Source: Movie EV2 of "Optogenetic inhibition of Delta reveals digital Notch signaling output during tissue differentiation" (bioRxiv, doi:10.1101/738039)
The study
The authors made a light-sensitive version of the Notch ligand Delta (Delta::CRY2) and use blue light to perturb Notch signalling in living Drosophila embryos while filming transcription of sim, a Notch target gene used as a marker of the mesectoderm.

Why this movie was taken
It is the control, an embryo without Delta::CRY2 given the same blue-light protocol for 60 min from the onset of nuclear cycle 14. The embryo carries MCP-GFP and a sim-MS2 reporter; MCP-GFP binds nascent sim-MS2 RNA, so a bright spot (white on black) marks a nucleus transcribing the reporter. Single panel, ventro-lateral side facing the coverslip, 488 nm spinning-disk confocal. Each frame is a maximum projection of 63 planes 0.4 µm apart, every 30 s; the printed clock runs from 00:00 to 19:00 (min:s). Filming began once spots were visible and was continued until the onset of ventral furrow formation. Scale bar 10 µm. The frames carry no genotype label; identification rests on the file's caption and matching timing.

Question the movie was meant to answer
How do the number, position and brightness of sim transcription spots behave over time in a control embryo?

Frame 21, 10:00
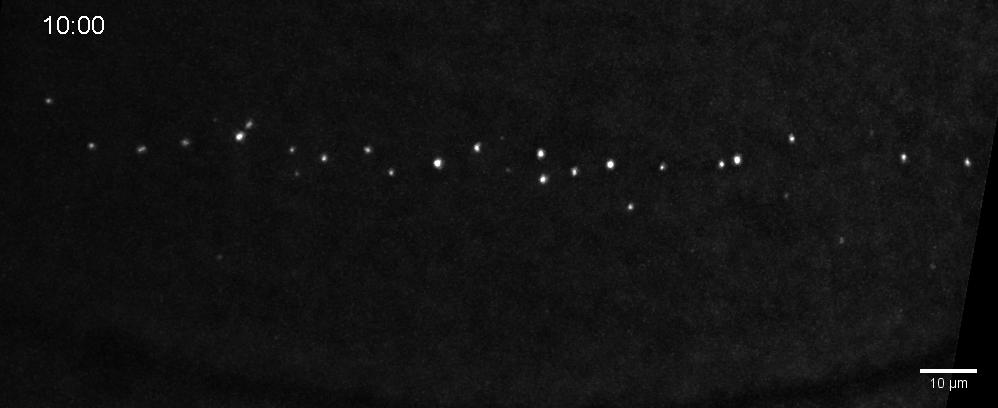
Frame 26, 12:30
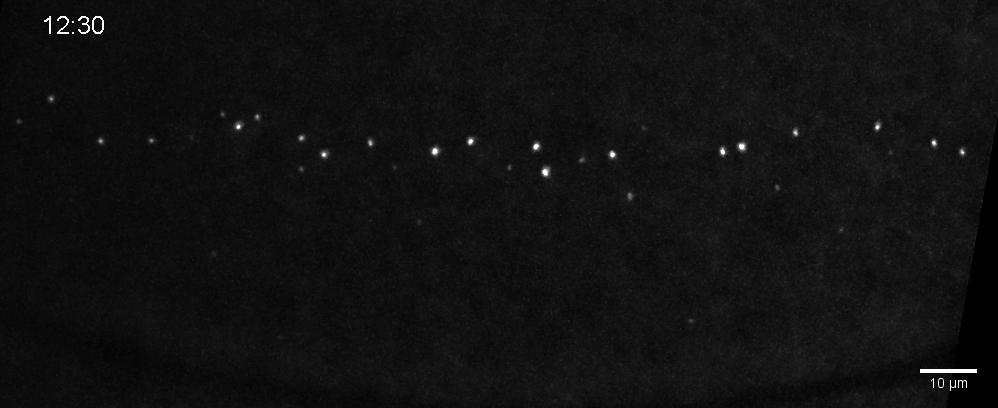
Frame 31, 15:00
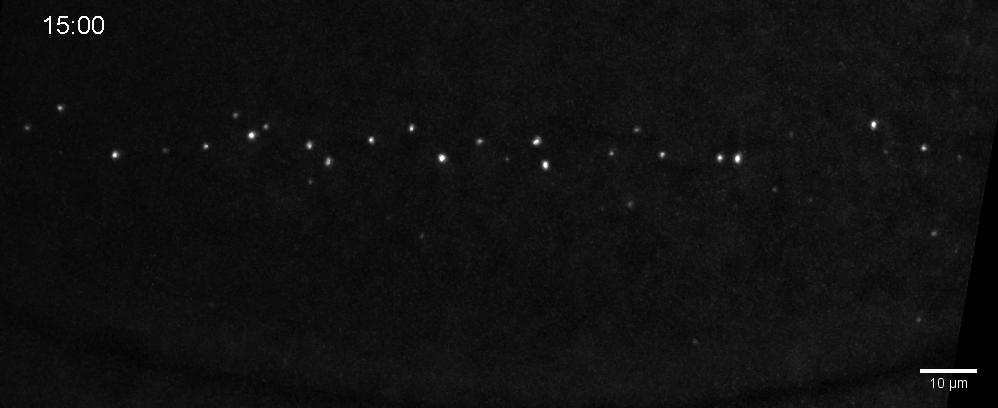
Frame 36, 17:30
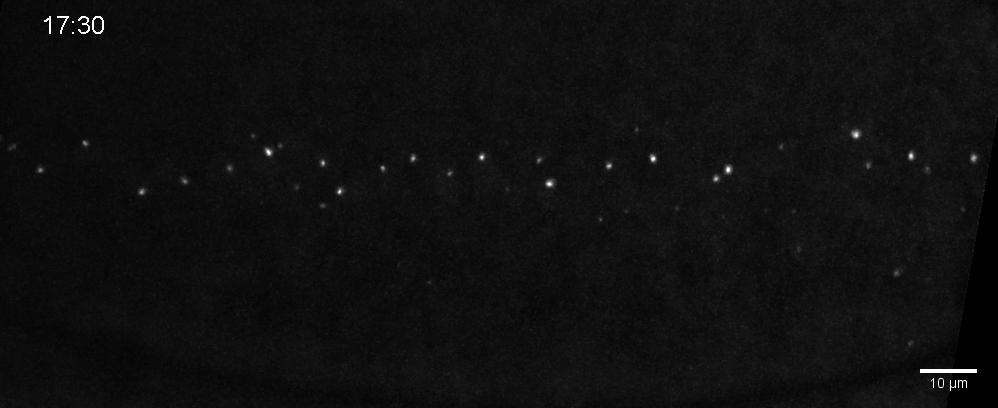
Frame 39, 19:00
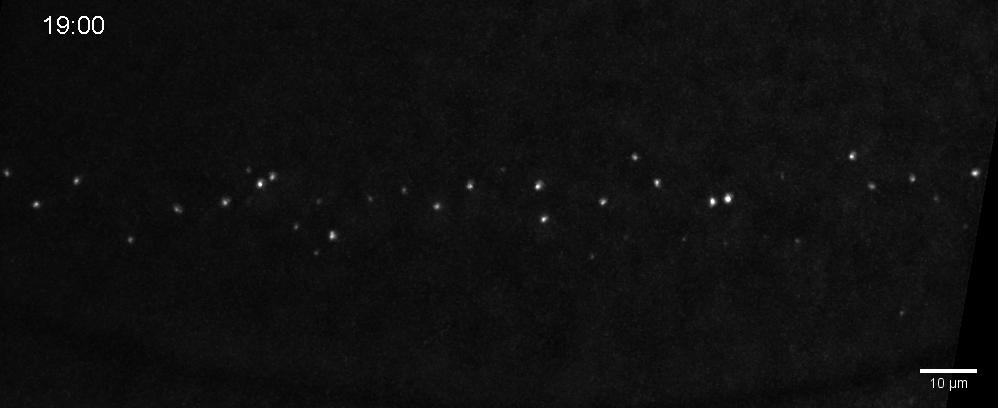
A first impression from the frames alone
The tissue between the row and an off-row sim-active nucleus stretches by roughly 40% or more as the row moves. In the frames, the off-row nucleus moves away from its row counterpart almost without interruption. Their spacing, estimated by eye from the close-ups, is about 17 µm at 15:30, 18 µm at 16:00 to 16:30, 21 µm at 17:30 and 24 µm at 19:00. Over 14:30 to 19:00 the off-row nucleus travels about 16 µm and the row nucleus about 6 µm. The notes concluded that stretch was not established and kept embryo rolling open. Rigid rolling toward the embryo limb should shorten projected distances, so lengthening argues for real strain. From established knowledge, marginal mesoderm cells stretch toward the midline during ventral furrow formation. By inference, this nucleus lies in stretching marginal mesoderm and still transcribes sim while the tissue is pulled.

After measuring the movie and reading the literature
One stray active nucleus pulls away from its row
As the fly embryo begins to fold, one Notch-target-active nucleus about two cells outside the main row nearly doubles its distance from the row in five minutes, and one in a second embryo does much the same, which fits the known stretching of cells at the edge of the future mesoderm although no cell outlines were imaged.

The tests that would settle the cause cannot be run: there are no z-stacks, no membrane or mesoderm marker and no movie with constriction blocked. What follows is projected movement of nuclei, and tissue stretch is an inference.

In this control embryo most nuclei transcribing the sim reporter form a row, the mesectoderm. A few weak spots lie on the side toward which the row later moves. The first reader said one of them pulls away from its row neighbour. Tracking confirms this. The nucleus is one smooth track. Its distance to the row nucleus is 10.5-12.1 µm in frames 22-27, then rises steadily from 12.6 µm at frame 29 to 23.6 µm at frame 39. From 14:30 it travels 15.8 µm in y and two row nuclei 6.3 µm each. Row-side pairs do not lengthen in general. In Movie EV3 another spot goes from 20.8 to 37.6 µm from a nearly stationary row nucleus.

These are single cases: 1 of 16 late off-row tracks here and 1 of 6 off-row tracks in EV3. Of the other late tracks starting at least 11 µm from the row, three lengthen modestly and one, starting 11.4 µm away, does not. Nearer the row, 2 of 11 lengthen and 2 shorten. Distance from the row does not significantly predict separation (p=0.094, n=16). Two EV4 spots starting 7-8 µm away also separate. An earlier impression of a sharp boundary depended on how the row was fitted and is withdrawn.

The reader dismissed rolling by assuming motion toward the embryo limb, which the frames do not establish. A direction-free bound works for the two large cases: within a 25 µm stack on an embryo-sized cylinder (radius assumed), rotation changes spacing at most about 1.5-fold, and 1.67- to 1.87-fold is seen. It does not settle the smaller cases. Sliding of a nucleus within its cell also remains possible, more so because this nucleus is an outlier.

The likeliest reading is elongation of peripheral mesoderm at furrow onset, which Rauzi and colleagues described in 3D. Sim reporter activity in some mesodermal cells was noted by Falo-Sanjuan and colleagues, and Notch-target transcription during gastrulation movements is known in mesectoderm. The source paper's sim text, Fig. 4 and Fig. EV5 report spot counts, onset and intensity, not displacement.

The observation is sound, with one strong repeat. The explanation is mostly textbook and untested here. What is left as new is small: two measured examples of a stray transcribing nucleus serving as a landmark for tissue movement.

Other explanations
1. Nucleus displaced within its cell (basal sliding in a tilted cell): about 15% as main cause. For: A is an outlier and the 2D data cannot separate nucleus from cell. Against: with tilt up to about 44° an 11 µm projected gain would need about 16 µm of differential apicobasal motion in the outward-projecting direction (inference).
2. Rigid rolling: about 3% for A and the EV3 spot. The reader's argument is not secure because the surface tilt is unknown; the dark band stays fixed while spots move. Direction-free bound: in a 25.2 µm stack on a cylinder of radius 75-100 µm (assumed) rotation changes spacing at most 1.34-1.51 fold; observed 1.67-1.87 and 1.81. Rolling is NOT excluded for the other tracks, whose fixed-partner gains are mostly under 30%, the largest being EV4 7.2->11.1 µm, +54% in row units but from a short start distance.
3. Different nuclei in successive frames: about 2% for A, about 5% for EV3; deeper spot C is insecure and unused.
4. Scale, focus or drift artefact: not supported; row pairs in the same frames do not lengthen.

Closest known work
Nearest: PMC4846315 (Rauzi 2015; passages opened): peripheral non-constricting mesoderm cells elongate toward the centre while lateral ectoderm shifts as a compact cohort. Same tissue behaviour, in 3D light-sheet; no sim reporter in the passages read.
PMC6706658 (Falo-Sanjuan 2019; passages opened): Video S2 legend notes sim-MS2 transcription in the stripe 'and some mesodermal cells'. Same off-row activity; no strain in the passages read.
PMC9183233 (Falo-Sanjuan 2022; passages opened): Notch-target transcription nearly doubles as mesoderm invagination starts, with DV movement of mesectoderm nuclei tracked; different cells.
PMC3774731, PMC9081377, PMC12898112: passages opened; furrow modelling, lateral ectoderm, Notch in ventral mesoderm; no equivalent measurement seen.
What is left as new: only the use of a stray transcribing nucleus as a landmark, with two measured examples.

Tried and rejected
The claim that spots within about 10 µm move as a block and stretch begins just beyond was dropped: retested with fixed partners it gives p=0.094 and exceptions on both sides. Row track P jumped after frame 36, so F-P and G-P lengthening in a check was discarded. Tracks C and D change speed abruptly and were not used. The dark band as limb or midline was rejected because it does not move. A second EV3 row nucleus could not be followed (4 SD or less).

